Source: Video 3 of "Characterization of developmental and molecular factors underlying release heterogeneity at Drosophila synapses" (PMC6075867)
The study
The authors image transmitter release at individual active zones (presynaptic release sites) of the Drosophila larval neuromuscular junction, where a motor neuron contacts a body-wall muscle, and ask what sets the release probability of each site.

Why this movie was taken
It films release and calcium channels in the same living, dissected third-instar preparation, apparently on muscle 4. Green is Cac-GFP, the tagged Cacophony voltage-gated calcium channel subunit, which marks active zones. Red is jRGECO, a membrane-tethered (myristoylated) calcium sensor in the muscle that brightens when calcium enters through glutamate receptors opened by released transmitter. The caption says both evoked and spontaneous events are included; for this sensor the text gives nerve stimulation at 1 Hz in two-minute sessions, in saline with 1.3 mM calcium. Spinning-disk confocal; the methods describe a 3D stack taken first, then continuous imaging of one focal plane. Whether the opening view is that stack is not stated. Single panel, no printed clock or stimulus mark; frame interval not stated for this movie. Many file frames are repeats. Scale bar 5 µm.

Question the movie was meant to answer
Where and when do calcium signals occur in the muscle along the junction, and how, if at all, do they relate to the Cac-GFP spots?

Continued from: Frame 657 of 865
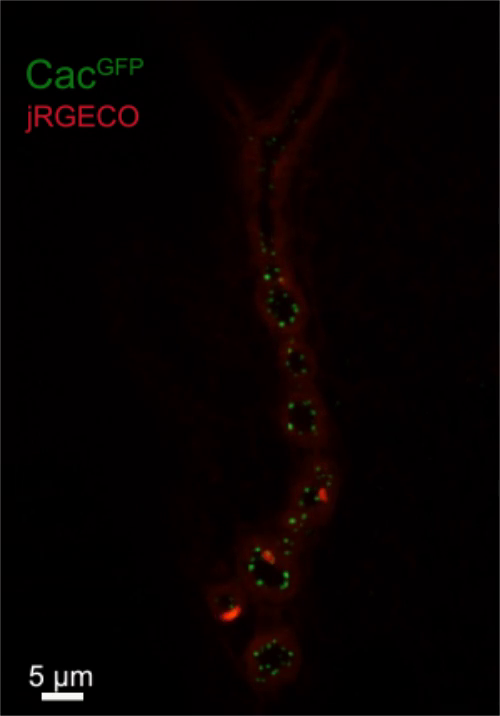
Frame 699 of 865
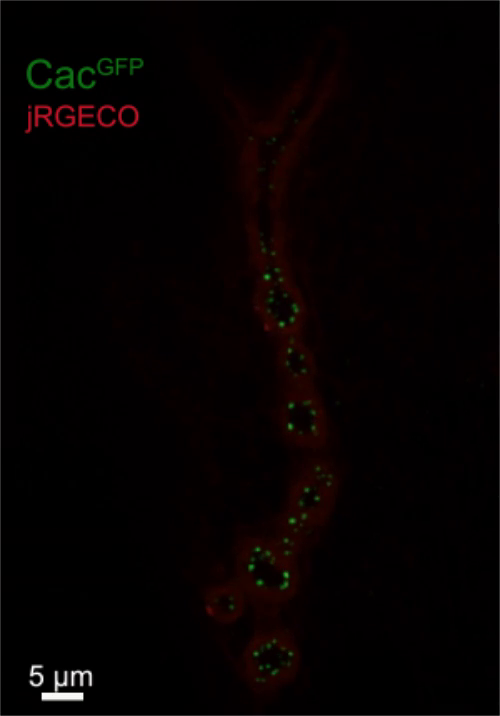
The motor neuron has driven another broad grouped release after the muscle cleared the last one and rested. jRGECO first rose at four places, then in the next image flared together at two spots on one fork branch, weakly at the opposite branch, at two places along the stalk, at a corner of the square bouton, on the upper lower-chain bouton and in a spot about 1 µm across on the terminal bouton's edge. Such synchrony along nearly the whole arbor strongly suggests a nerve spike, whose response probably began as the first of these images was being taken.

The lower-chain bouton answers on the same flank in two consecutive groups, each time overlapping a moderate Cac-GFP spot, so one site there may have a high release probability. The lower large bouton fails despite its brighter clusters, so local factors besides channel number, or simply chance, probably matter.

Those signals are now gone, but the side bouton's outer edge and the uppermost bouton's outer flank, which did not respond in the group, show faint spots that appeared one image after it. They could be separate spontaneous fusions or delayed release.

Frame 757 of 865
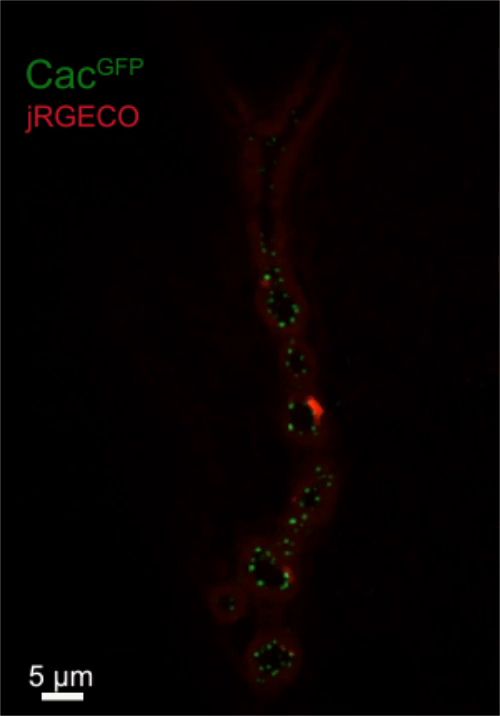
The junction has released in three multi-site responses whose spacing is no longer regular, so it is harder here to say which a spike evoked. In the first, which came only a few images after the last broad group, jRGECO flared together at the uppermost bouton's lower flank, on the upper lower-chain bouton and in a streak almost 3 µm long on the terminal bouton. Nearly all of it was gone by the next image. The uppermost bouton's flash arose where a faint spot was just seen, so that region probably released twice in close succession. After a quiet spell, one fork branch, the uppermost bouton's same flank and the upper edge of the lower large bouton flared together, with weak signals at the stalk and lower chain; sites more than 50 µm apart favour a spike.

Three images later, and still now, the square bouton floods about 3 µm of its outer corner, with weaker signals at the neck above the uppermost bouton, on the lower large bouton's flank, in the lower chain and at the terminal bouton.

The lower large bouton's signal again adjoins its brightest Cac-GFP pair, modest support for higher release probability at channel-rich sites. The lower-chain bouton again released over a moderate Cac-GFP spot in the first response, its third in a row there, but that spot fails in the next two, so even a frequently responding site remains probabilistic.

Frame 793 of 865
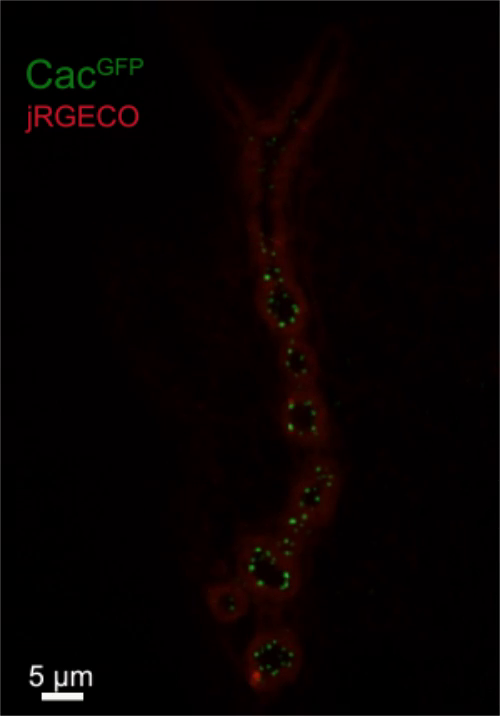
The muscle has cleared the square bouton's flood, the square bouton has released there again alone, and a broad grouped release has then followed. At the outer corner, jRGECO shrank to a faint spot over several images, so a large load, or repeated release, took longer to clear than most flashes. The corner then flared again over about 2 µm, within a micrometre of the first flood, and a weak spot in the upper lower-chain bouton came one image later. With no synchronous partner, these were probably spontaneous, and the same few micrometres thus appear to support both grouped and solitary release, though several neighbouring sites could share that corner.

In the group, the muscle flared at one fork branch, beside the stalk, at two places on the uppermost bouton, at three other corners of the square bouton, weakly in the lower chain, on the lower edge of the lower large bouton, at the side bouton's outer edge and, over about 3 µm, at the terminal bouton's far end. Synchrony over more than 60 µm favours a nerve spike. The square bouton's flashes sit on its brighter Cac-GFP spots, which had often stayed silent before, so channel-rich sites do answer some spikes.

The spot now left at the terminal bouton's far end is the tail of that group. It lies outside the main Cac-GFP ring, near very dim spots, so its releasing site may be channel-poor or out of focus.

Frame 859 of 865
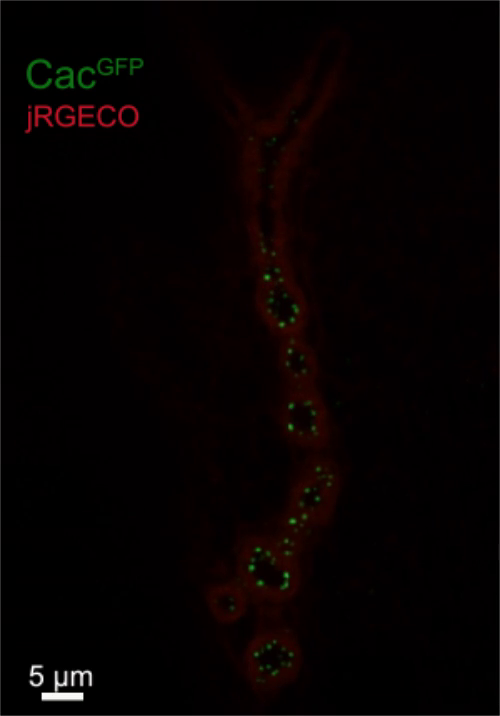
The junction has released at the terminal bouton's far end in a second group running, now with the side bouton's inner edge, and has since been silent. The earlier group's signals were gone within two images. After a quiet spell of the usual length, jRGECO flared very strongly in a crescent about 3 µm long on the side bouton's inner edge, again at the same far-end spot, and faintly at one corner of the square bouton some 25 µm away. A nerve spike probably drove these together: the sites are few, but they answer together about one regular interval after the last group. The signals at the side bouton and the far end were renewed in the next image, then all had cleared.

The far end's repeat, at the same place within about a micrometre, strengthens the case for a site there with high release probability, despite only dim Cac-GFP nearby. The side bouton answered at its outer edge in the last group and at its inner edge now, so different sites succeed on different spikes. The crescent lies beside few visible channel spots, whereas the lower large bouton's bright clusters fail. Channel abundance in this plane therefore cannot by itself predict individual events, though out-of-focus channels and chance both limit that comparison.

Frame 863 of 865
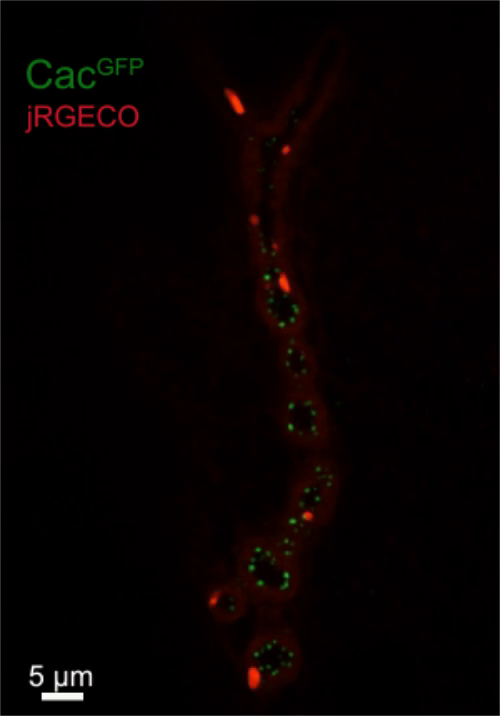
The motor neuron has driven another broad grouped release after a rest of the usual length. jRGECO flares together over about 70 µm: strongly along one fork branch, at the upper edge of the uppermost large bouton and at the terminal bouton's far end, with smaller spots at the fork, along the stalk, in the lower chain and on the side bouton's outer edge. Such synchrony strongly favours a nerve spike.

The terminal bouton's far end has now answered in three successive groups, which further supports a high release probability there despite only dim Cac-GFP nearby. The side bouton's outer edge, which also flared alone early on, has joined several groups including this one, so that region probably supports both spontaneous and evoked release.

The small, square and lower large boutons fail although their channel clusters persist. Across this movie, calcium entry stays local and near boutons, the stalk or the fork, and flashes arise closer to visible Cac-GFP spots than chance would place them, but the brightness of a spot does not predict whether it answers a given spike.

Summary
Motor neuron active zones, marked by Cac-GFP calcium channels, release glutamate. It opens muscle receptors that admit calcium, which jRGECO reports beside the bouton. No clock or frame interval is given, so times are file frames; the file holds about 209 distinct images.

The opening frame is probably a projected map of sites, and later frames a single plane, which shifts slightly just before frame 537. The muscle alternated between rest (frames 211, 621) and brief local flashes. Grouped flashes at distant sites began at frames 35, 73, 109, 143, 181, 215, 253, 293, 323, 361, 395, 433, 469, 503, 549, 589, 623, 653 and 691, then less regularly at 709, 743 and 755, and again at 789, 823 and 863. Most groups lie 7–10 images apart, usually 8 or 9, which with their synchrony strongly suggests a regularly stimulated nerve. If stimulation was at 1 Hz, as the text gives for this sensor, the file covers about 24 s. In most groups under a third of the signal remained one image later, so several of the note frames (39, 147, 657, 793) show tails. Groups ranged from about three sites (433, 469) to fifteen (35, 549). Solitary flashes, as at 65, 353, 369, 409, 489, 537 and 773, were probably spontaneous fusions. Whole boutons failed in one group and answered in the next (623, then 653) while Cac-GFP clusters kept their pattern, so failures probably reflect probabilistic release rather than channel loss.

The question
Where: calcium signals are local patches, mostly 1–4 µm and at most about 8 µm, along bouton edges, the stalk and the fork; none spreads along the whole junction (143, 549, 623). When: they come as regularly spaced groups with occasional single events between them; without a stimulus mark, evoked and spontaneous are inferred from timing and synchrony. Relation to Cac-GFP: on the boutons, about 40–50% of grouped flashes peaked within 0.6 µm of a visible spot, against 12–13% of random points in the jRGECO sleeve (which includes points away from the bouton edge), so flashes arise near channel clusters. Spot brightness related only weakly to how often a spot answered (rank correlation 0.11 before the focal shift and 0.32 after, over 14 and 11 groups). This sample is short and confined to one plane. Longer recordings at this junction found a strong correlation between channel abundance and release probability (average r = 0.74; PMC6435823). The movie therefore shows that channels mark candidate sites; it cannot by itself test how abundance sets their probability.

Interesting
1. The terminal bouton's far end flashed repeatedly (143, 181, 215, 469, 589, and 789, 823, 863 in succession), about eight of 25 groups. One high-probability site, or several neighbours, could explain this. Confidence is moderate to high for a recurrent region, low for one site. Frame 1 shows Cac-GFP there, so the dimness in later frames may be focal. Volumetric imaging with marked stimuli would test this.

2. Some regions flashed both alone and in groups: the side bouton's outer edge (alone at 65; in groups at 73, 181, 433, 589, 789, 863) and the lower large bouton's upper edge (alone at 369; in groups at 623, 653, 743). The same sites may support spontaneous and evoked release. Confidence is moderate for regions, low for single sites, since neighbours cannot be separated. Mapping spontaneous events in tetrodotoxin, then evoked events after washout, with subpixel localization, would test it.

3. Solitary flashes were mostly about 1–2.5 µm long, whereas grouped ones reached 5–8 µm (143, 215, 549, 623). This favours crescents that pool several sites released by one spike, over spread from a single site, though saturated display and calcium spreading in the postsynaptic folds also widen strong signals. Confidence is low to moderate. Faster imaging, and comparing quantal event sizes in tetrodotoxin, would distinguish these.

